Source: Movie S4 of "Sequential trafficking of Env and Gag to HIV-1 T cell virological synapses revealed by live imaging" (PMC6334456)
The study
The authors built an HIV-1 clone whose envelope protein Env carries superfolder GFP in place of its V1V2 domain (Env-isfGFP-∆V1V2). They use it with fluorescently tagged Gag to follow both viral proteins in living cells at virological synapses, the contacts between infected and uninfected T cells.

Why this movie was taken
It follows one donor-target pair at short time intervals. The donor is a Jurkat T cell co-transfected with tagged Gag and Env-isfGFP-∆V1V2; the target is a primary human CD4 T cell. Dashed outlines and labels mark them in the opening frame. Green should be Env and red Gag (mCherry); the caption says Gag-iGFP, but the text and Methods point to Gag-iCherry. Grey shows cell outlines, probably the transmitted-light channel (not stated). Spinning disk confocal, 18 z steps, sharpest focal planes displayed, 10 s per frame; printed clock from 10 s to 7 min 30 s. Scale bar 20 µm. The film includes a paused frame and a false-colour view of Env intensity; many file frames are repeats.

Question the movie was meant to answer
Where are Gag and Env in the donor cell while it touches a target cell, and does either distribution change over time?

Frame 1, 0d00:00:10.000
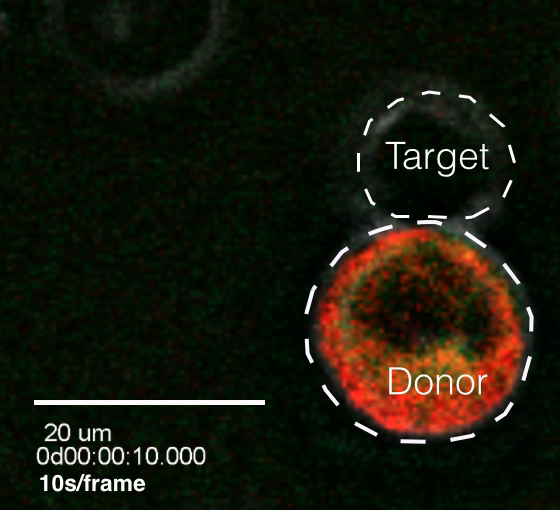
A Jurkat donor making HIV-1 Gag and Env is touching an uninfected primary CD4 T cell, a pair that can form a virological synapse. From other work, Gag is made in the cytosol and assembles on the inner plasma membrane. Env is made in the ER, matures through the Golgi, reaches the surface and is rapidly endocytosed, leaving much of it in internal compartments. Surface Env binding CD4 holds the cells together, and Gag often gathers at the contact. The movie asks whether either protein shifts during contact, and whether they move together.

At this point the donor does not look polarised toward its target. Gag fills the cytoplasm and is strongest around the cell edge, with no distinct plaque at the contact, so much of it is probably still unassembled or diffusely membrane-bound. Env is relatively enriched beside the dark, probable nucleus, in a patch on the side away from the target, plausibly Golgi or recycling endosomes; a fainter Env rim around the nucleus could be ER and nuclear envelope. The nucleus thus lies between this Env pool and the contact. The target shows no clear viral signal, so no transfer is evident. How long the cells had been touching is unknown.

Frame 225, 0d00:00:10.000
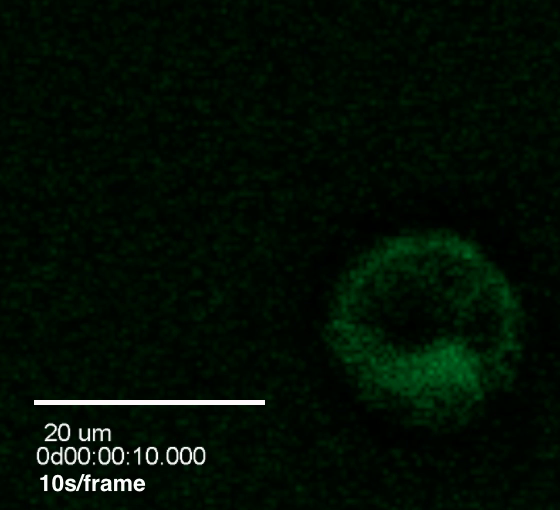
No biological time has passed: the clock still reads 10 s, and the two viral proteins are now shown separately. They occupy different parts of the same donor cell. Gag spreads through the cytoplasm and reaches the cell edge all round, without a distinct cap facing the target, as expected of a cytosolic protein with some already at the membrane. The on-screen label confirms it is Gag-iCherry.

Env alone is concentrated in a patch filling an indentation of the nucleus on the side away from the target, and thins out toward the far cell edge. In lymphocytes such an indentation usually holds the centrosome, Golgi and recycling endosomes, so Env is probably held in that secretory or endocytic pool, with the centrosome not yet turned toward the contact. Its faint rim lies partly inside the Gag edge, favouring ER or nuclear envelope over surface Env, although the thin cytoplasm near the contact makes the two hard to separate. Gag also occupies the Env-rich region, so overlap there need not mean co-assembly.

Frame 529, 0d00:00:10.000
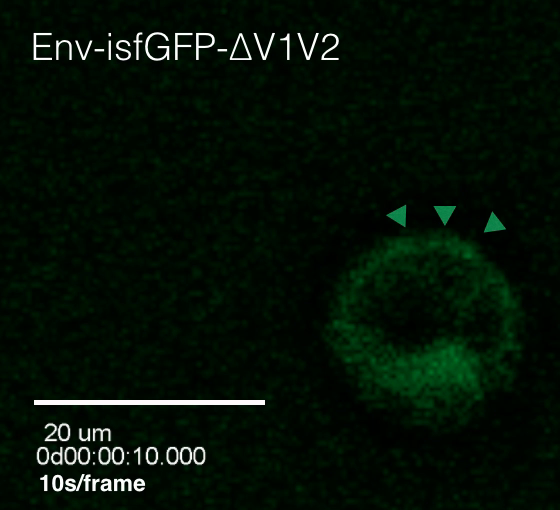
The clock still reads 10 s, so the donor has not changed, but the arrowheads draw attention to a second, smaller Env population along its contact-facing edge. Env there is uneven: short denser stretches lie under the arrowheads, the strongest toward one end of the arc, and at its brightest the arc carries roughly 1.3 times the Env of the rim along the cell's flanks. It runs through the thin cytoplasm between nucleus and contact, mostly at or just inside the Gag rim, so its position does not separate the possible sources. ER squeezed between nucleus and membrane, vesicles beneath the membrane, or surface Env held in patches by CD4 on the target would all look like this. In other work Env gathers at contacts within minutes of attachment (PMC8781834), but in so dim a signal a single time point cannot show that these patches persist.

Most Env is still in the pool in the nuclear indentation, away from the target. Whether that pool feeds the contact is what the coming minutes can test.

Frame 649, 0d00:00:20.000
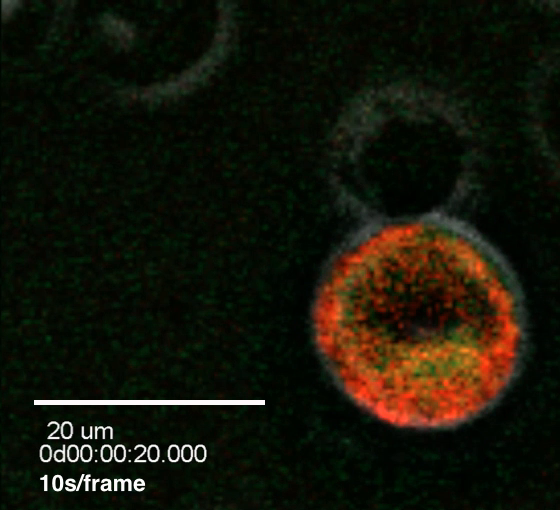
Ten seconds on, the donor keeps the same arrangement. Env remains in the nuclear indentation away from the target, and Gag still fills the cytoplasm and lines the edge, with no cap at the contact. The target stays attached and free of clear viral signal. This is expected over so short a time: in other T cells, turning the centrosome and Golgi toward a partner takes minutes, as does assembling a single Gag particle. Single vesicles can cross several micrometres in ten seconds, so a steady pool does not rule out traffic through it.

Along part of the contact-facing side, a thin Env-rich margin lies just outside the strongest Gag. It could be surface Env, which would fit the arrowheaded patches, but Gag also sits farther from the cell outline there than on the opposite flank, so a small shift between channels is as likely. With Gag overlaid, the persistence of the individual Env patches cannot be judged.

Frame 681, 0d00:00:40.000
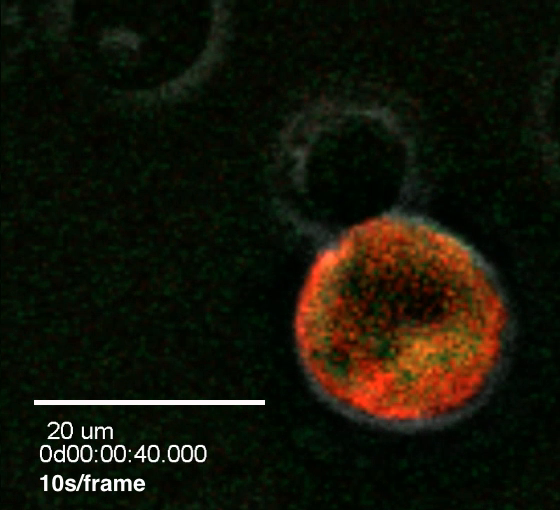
The donor and target T cells pivot together. The target shifts by about 4–5 µm in 20 s, within the range of a crawling primary T cell, and swings about 13° around the donor, while the donor moves 1.5–2 µm. The donor's interior turns in the same sense by about 15°, Env pool and nuclear indentation included, so the pool stays on the far side of the nucleus. A bond that keeps hold of one region of donor surface would produce this, rather than the target walking over the donor or the secretory apparatus reorienting toward the contact. Some tilt or change in focal plane is possible, since Gag-poor patches appear deep in the cytoplasm beside the nucleus.

The donor edge now has a notch where the target's margin meets it, with a bright Gag shoulder alongside, about 1.2–1.3 times the average rim. It could be early Gag accumulation or just folded membrane or cytoplasm pressed into the notch; persistence would decide. No viral signal is evident in the target.

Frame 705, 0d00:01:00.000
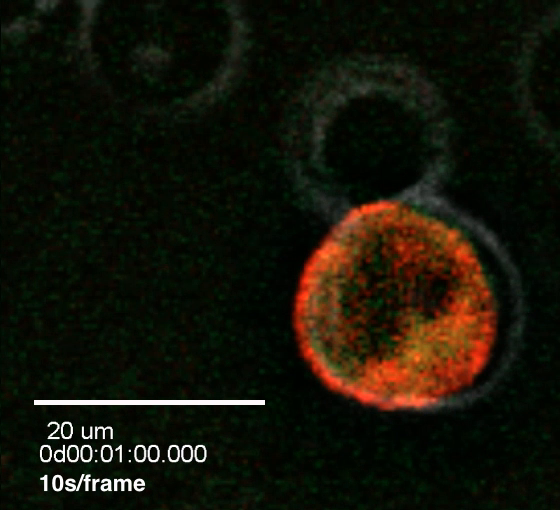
The Env pool does not reorient over these 20 s. It stays in the nuclear indentation on the side away from the target, with no further turning relative to the donor's centre. That fits the earlier rotation being a pivot rather than the start of centrosome repositioning.

The notch smooths into a rounded edge, but the Gag beside it does not disappear: that flank next to the target keeps about 1.2 times the average rim signal throughout and is the brightest sector of the edge at 1:00. A persistent Gag-rich stretch of membrane or a thicker band of cytoplasm there would both fit, and losing the notch makes a simple fold less likely. Under the target itself Gag only matches the average rim, so there is still no distinct synaptic plaque.

The donor and target outlines stay attached as they move. The donor outline now sits up to 2 µm off the Gag edge, so the transmitted-light and fluorescence images do not match exactly, through capture in turn, different planes or poor registration. This also weakens the Env margin outside Gag as evidence of surface Env.

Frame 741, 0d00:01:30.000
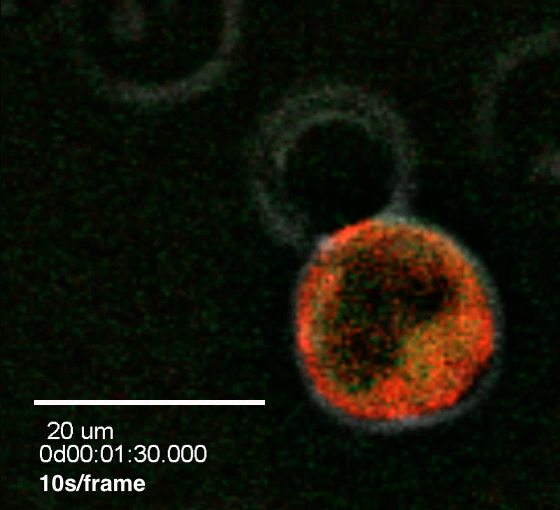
The target T cell and the donor's interior keep turning together. Measured between the two cell outlines, which share one channel, the target moves only about 10° around the donor, with no obvious loss of contact length, and the donor's nucleus and cytoplasm turn in the same sense by about as much. The Env pool goes with them, so it stays in the nuclear indentation about 140–145° from the contact. This continues the pivot rather than showing sliding, or centrosome reorientation toward the target.

Two Gag-poor lobes now flank the pool and join into one large, dark, probable nucleus. This strengthens the indentation reading, and suggests the Gag-poor patches I placed beside the nucleus earlier were parts of it.

Gag still lines the donor edge and fills the far cytoplasm. The Gag-rich flank beside the target drifts away from the contact with the turning cell and has nearly merged into the average rim by 1:30, so it was not held at the synapse. The thin Gag arc beneath the target is matched elsewhere, so there is no plaque. The outline settles back closer to the Gag edge. No clear viral signal appears in the target.

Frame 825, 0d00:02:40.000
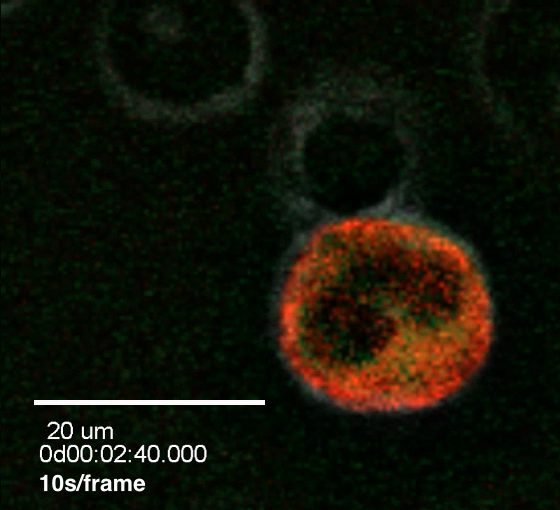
The donor is still not polarising toward its target; the pair rocks, with the donor's interior turning farther than the target. Both swing about the donor's centre in the same sense until about 2 min, then swing back, but the interior goes through roughly 15° out and 30° back while the target covers about half of that. The Env pool therefore comes somewhat nearer the contact around 2 min and returns to about 140–145° by 2:40, still in the nuclear indentation. Centrosome reorientation would narrow that angle and hold it; a brief narrowing that reverses looks more like rolling. The cleft looks deeper at the end, with two clear nuclear lobes, but tilt or a changed focal plane could expose it.

A neighbouring unlabelled cell touches the target's outline at 2:10–2:20 and then separates, without dislodging it. The target flares against the donor on both sides of the contact by the end, possibly modest spreading over its surface; adhesion clearly survives the rocking. Gag lines that edge no more than about 10% above the average rim, so no plaque has formed, and the target shows no clear viral signal.

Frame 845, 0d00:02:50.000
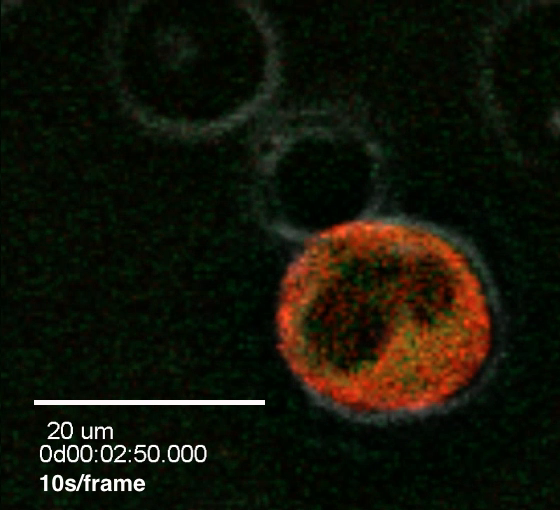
The target T cell shifts around the donor while the donor's interior stays almost put. It moves about 10° between the two cell outlines, roughly 2 µm relative to the donor in 10 s, with contact kept, so the bond may tolerate a little rolling or sliding as well as the rocking seen earlier, although a step this small is close to the measuring error. The Env pool barely turns and is now slightly more nearly opposite the contact; the secretory centre is not following the target. The target also comes close to the neighbouring unlabelled cell again, though touching is uncertain.

The flares beside the contact shrink to a thin lip on one side and a small wedge on the other, which weakens my suggestion that the target was spreading. The nuclear lobes look less separate, probably through tilt or focus. Gag lines the contact no more strongly than elsewhere, and the target stays clear of viral signal.

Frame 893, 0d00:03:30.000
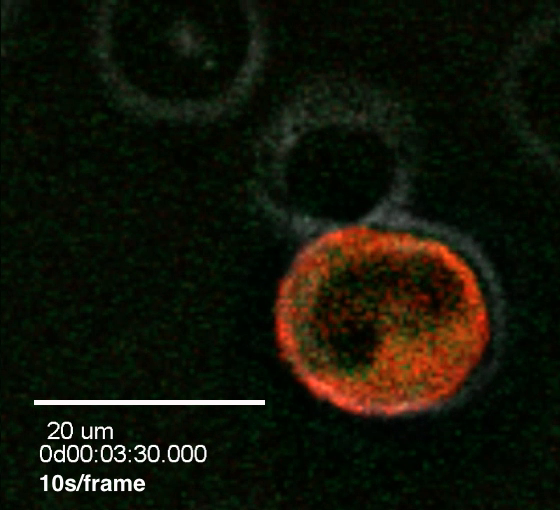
The target T cell keeps its hold on the donor while rocking and ending part of the way back, by about 10° over 40 s. It also draws clear of the neighbouring unlabelled cell, so any touch there was brief. From 3:10 on, a wedge of target or donor margin fills the angle on one side of the contact, and the opposite side broadens too. As this lasts for at least 20 s, modest spreading of the target becomes more plausible again.

The donor still does not polarise. Env remains pooled in the nuclear indentation, about 150° from the contact. That pool becomes more Gag-weighted, but the merged view cannot separate Env loss, bleaching and a focal change. Gag forms a sharper rim, brightest on a flank rather than at the target, which argues against a synaptic plaque.

Env-channel signal in and around the target stays within background noise, so there is no evidence of transfer. The displaced donor outline seems to cross inside Gag on the opposite flank, supporting misregistration.

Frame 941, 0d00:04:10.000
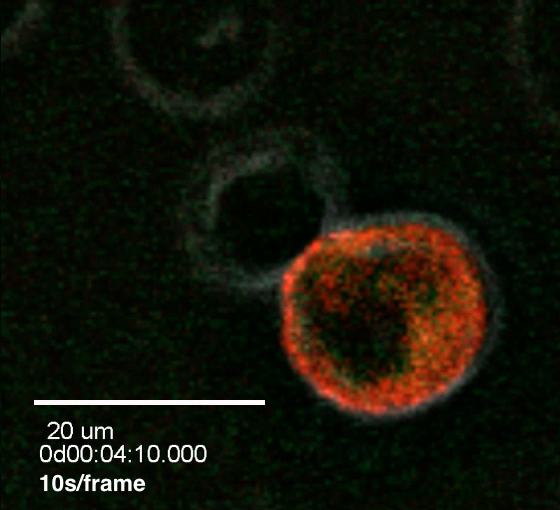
The target-donor pair makes its largest swing so far, mostly by turning as a unit. The target moves about 30° around the donor in 40 s, chiefly in two bursts (3:40–3:50 and 4:00–4:10), and the donor's interior, Env pool included, turns the same way by a similar amount. The pool therefore stays about 145° from the contact. A firm bond to one region of donor surface would explain this better than sliding, and centrosome reorientation would have narrowed the angle. The neighbouring unlabelled cell meets the target's outline at 3:50–4:00 and has parted by 4:10, so a push or tug from it could have helped drive the turn.

From 4:00 one nuclear lobe fills in with Gag, leaving a single dark lobe beside the pool. The donor has probably also rolled out of plane, or the displayed plane changed, bringing cytoplasm into view; the nucleus need not have reshaped.

The donor edge looks flattened under the target, but Gag there matches other stretches, so no plaque has formed. The wedge beside the contact narrows after 3:40, weakening the case for spreading. The target shows no clear viral signal.

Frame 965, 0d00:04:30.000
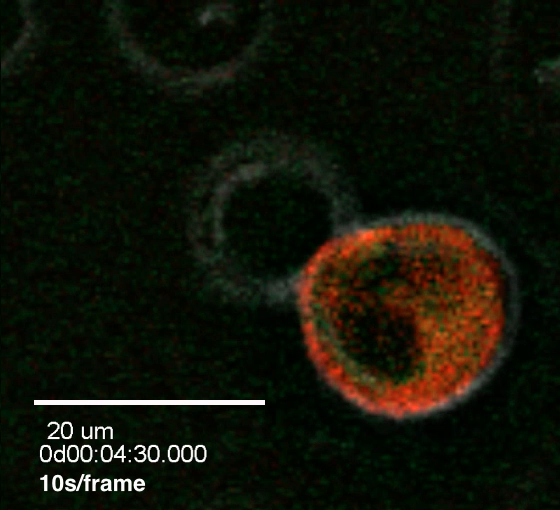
The donor and target hold the same mutual arrangement for these 20 s after their large turn: the contact changes direction by only a few degrees as the donor shifts roughly 1.5 µm. Adhesion persists, and the Env pool stays beyond the nucleus, about 145° from the contact. With the turn over, the secretory centre still does not start toward the target.

A dark lobe partly reopens on the contact side, separated from the larger lobe by a band of Gag-containing cytoplasm. This supports rolling or a changed focal plane, rather than nuclear reshaping, as the reason the lobe filled in.

A short Gag-bright stretch stays at one corner of the contact throughout. It could be a small assembly patch, but the overlapping cell outline may brighten it and other rim segments come close, so I would not call it a plaque. A thin, apparently Env-rich arc inside the Gag rim, along the donor flank next to the contact, could be nuclear envelope or ER, but the displaced outline also falls there. The target shows no clear viral signal.

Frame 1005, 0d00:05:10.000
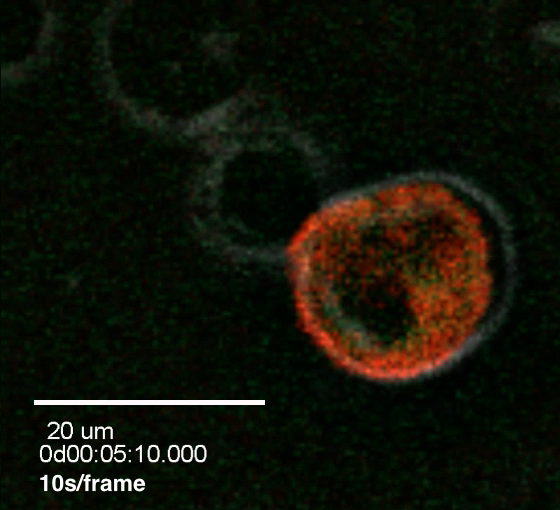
The donor still does not polarise, although the bystander cell rejoins the pair: it closes in on the target from the side away from the donor, and by 5:10 their outlines meet again. The target may now bridge the two cells, but overlap in projection is possible. Its direction from the donor changes by only several degrees and largely returns by 5:10, while donor and target drift together by up to 3 µm, mostly in the last 10 s. Adhesion therefore holds during movement.

Env stays pooled in the nuclear indentation, at least 145° from the contact, so the secretory centre is not approaching. The Gag-bright stretch at one contact corner fades, and by 4:50–5:00 the brighter Gag lies nearer the middle of the contact, though a sector of the far edge matches it. By 5:10 the opposite corner is drawn to a bright point, probably by local pulling or folding, with similar Gag on the adjacent flank and no plaque.

The arc I called apparently Env-rich looks mostly like transmitted-light contrast, since it strengthens as the outline shifts off Gag, though nuclear envelope may contribute. The target shows no clear viral signal.

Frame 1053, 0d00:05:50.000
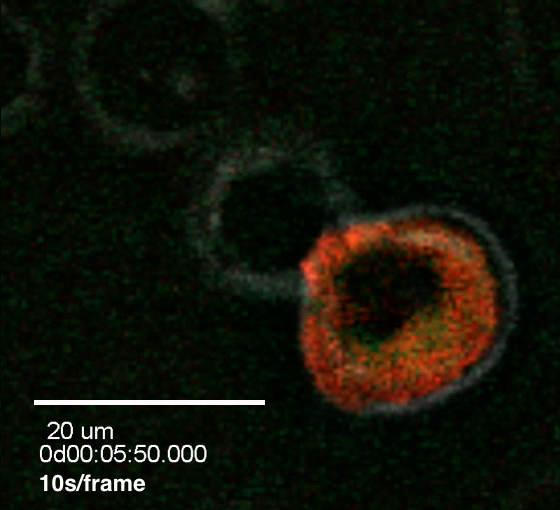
Gag becomes enriched where the donor meets its target, the first time the contact is clearly the brightest part of its edge. From 5:20 a stretch around the drawn-out corner peaks at about 1.4–1.6 times the average rim. It spans some 40–60° of the edge at 5:20–5:40, then shortens by 5:50 but stays bright. Recruitment or assembly at the contact could do this. Folding could too, because the edge beside the corner flattens and the cell turns angular, as sustained pulling by the target's margin would make it. A wedge at the opposite corner lasts from 5:20, reviving modest target spreading.

Env does not join it. The brightest part of its pool appears to swing roughly 25–30° to lie almost opposite the contact, the reverse of centrosome reorientation. But the two nuclear lobes merge into one dark area within the first 10 s and the interior no longer matches its earlier pattern, so roll or a changed focal plane probably explains most of this. The same change could also have brought a Gag-richer stretch of edge into view.

The pair stays attached, with the target's direction changing by only a few degrees. The bystander draws away by 5:40–5:50, so any bridge was brief. No clear viral signal appears in the target.

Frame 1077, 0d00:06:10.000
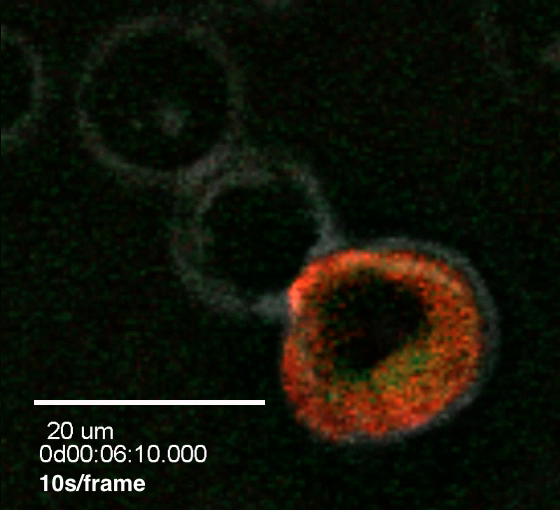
The donor keeps extra Gag at its contact-facing edge. The Gag-bright corner has lasted about a minute; by 6:10 it has extended from a point into a stretch of about 60° of the edge, peaking near 1.5 times the average rim, while the rest of the rim is duller. Slow recruitment to a pulled membrane site could do this, but so could folded membrane or thin cytoplasm squeezed against the nucleus, so I would not yet call it a synaptic plaque. A slight dent beside the corner still suggests pulling.

Env does not follow. Its pool stays beyond the nucleus, nearly opposite the contact, with no distinct Env patch at the Gag-bright stretch. The nucleus remains a single dark area with a nearly straight face toward the pool.

Adhesion holds as the donor drifts about 3 µm and the target somewhat less. The wedge at the other corner persists, supporting modest spreading. The bystander meets the target's outline again, and the target shows no clear viral signal.

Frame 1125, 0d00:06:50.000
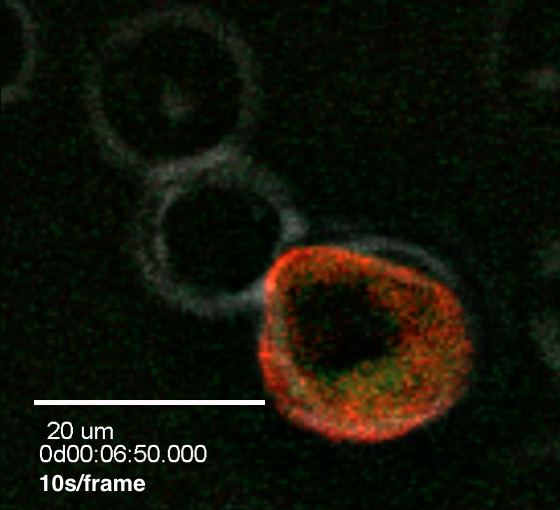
The donor is drawn out toward its target: its contact end becomes a smooth, blunt nose and the adjoining flank flattens, mostly in the last 10 s. Traction through the adhesion would explain this, since the target moves up to 3–4 µm and the donor about half as far in the same direction. However, the donor outline stays convex where the Gag edge has flattened, so focal-plane or timing differences may exaggerate the taper.

Gag stays enriched around the nose through all 40 s, at about 1.5–1.6 times the average rim at its peak. One neighbouring flank and the far edge come up by 6:50, but only to about 1.2 times. An enrichment that outlasts changes in the shape of the corner is harder to blame on one particular fold, so recruitment or assembly at the contact becomes more plausible. Membrane geometry is not excluded, because the nose itself is still strongly curved. Env stays pooled beyond the nucleus, roughly opposite the contact, with no visible shift toward the nose.

The bystander and target keep their outlines together throughout, making a real three-cell chain more plausible, though overlap remains possible. The target shows no clear viral signal.

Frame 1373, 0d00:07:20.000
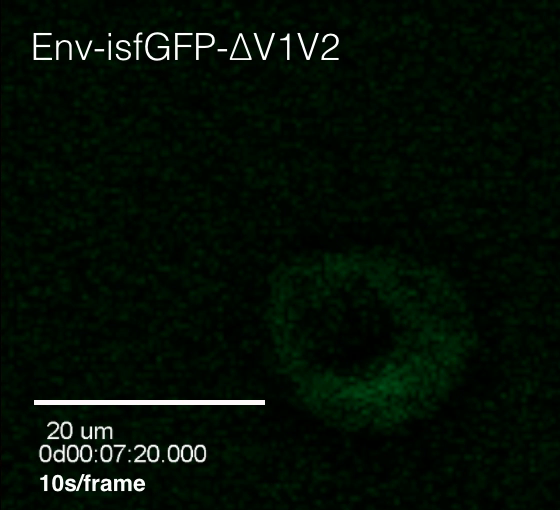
Gag remains enriched where the donor meets its target. With Gag shown alone, the arrowheaded corner is brightest, about 1.6 times the average rim, and the bright rim runs along both adjoining edges over about 55° of the cell, duller and more broken over most of the rest. In the Gag-only view at 10 s the contact was no brighter than average. No outline overlaps it here, so that cannot explain the brightness; recruitment or assembly at the contact is plausible. Folded membrane remains possible, because the nose sharpened into a corner by 7:10. Gag-rich, Env-poor protrusions also occur at the leading edge of such donors in another film of this study, so Gag here does not by itself prove a synapse.

Env has not followed. Its main pool stays beyond the nucleus, and the faint Env facing the target shows no brightening at the Gag-rich corner. Gag can reach membrane from the cytosol without the secretory centre turning, which may explain the mismatch, though bleaching or dim signal could hide a little surface Env. The target shows no clear viral signal.

The label now reads Gag-iGFP, probably a slip: a second GFP could not be told apart from Env's.

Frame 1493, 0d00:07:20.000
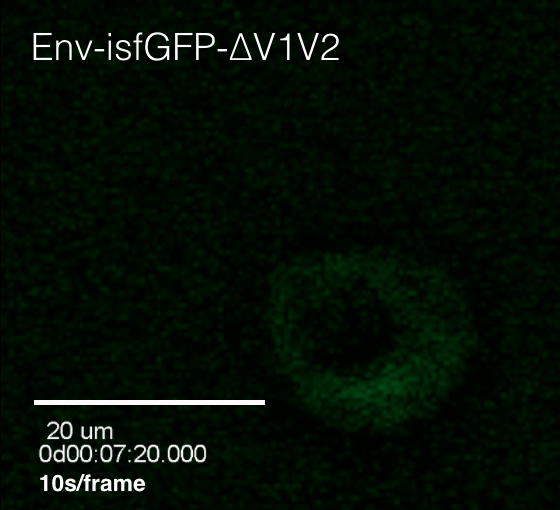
The donor has not changed: the clock still reads 7:20, and this held view of Env alone shows the same instant, so it adds no evidence about traffic or persistence.

Env remains densest against the nucleus on the side away from the target, and its signal spreads into a broad crescent of cytoplasm rather than a compact spot. That fits a Golgi or recycling-endosome pool with ER Env around it, though this view cannot separate them. The thin cytoplasm between nucleus and contact holds only faint, diffuse Env, with none of the short denser stretches marked by arrowheads at the start. This weakens my earlier suggestion that CD4 was holding Env there in lasting patches, although bleaching, rotation or a different focal plane could hide them. The target shows no Env above background, so transfer remains undetected.

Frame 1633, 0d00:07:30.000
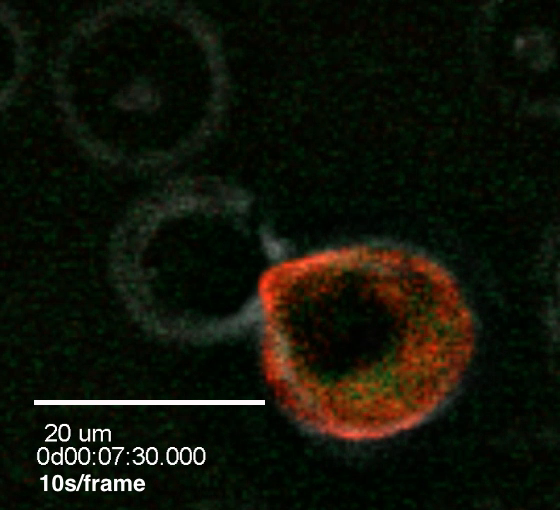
The donor keeps its bond to the target and its Gag-bright corner through the last 10 s, while Env still does not follow. The corner stays pointed, with strong Gag along both adjoining edges, at about 1.6 times the average rim, so local recruitment or assembly remains plausible. Its shape also fits sustained pulling that folds membrane and concentrates Gag. The main Env pool lies beyond the nucleus, roughly 145° from the contact, so the secretory centre has probably not turned.

Donor and target shift together by less than 1 µm. The bystander edges away from the target, leaving a narrow gap, which weakens the three-cell chain I favoured at 6:50.

Over these 7 min, then, Gag changed late, from a fairly even rim to a contact stretch that has lasted since about 5:20, whereas Env kept its internal, far-side position despite swings of the pair. No clear viral signal reached the target. In one pair, with dim Env, fading signals and an unknown contact age, slow recruitment or little surface Env could be missed.

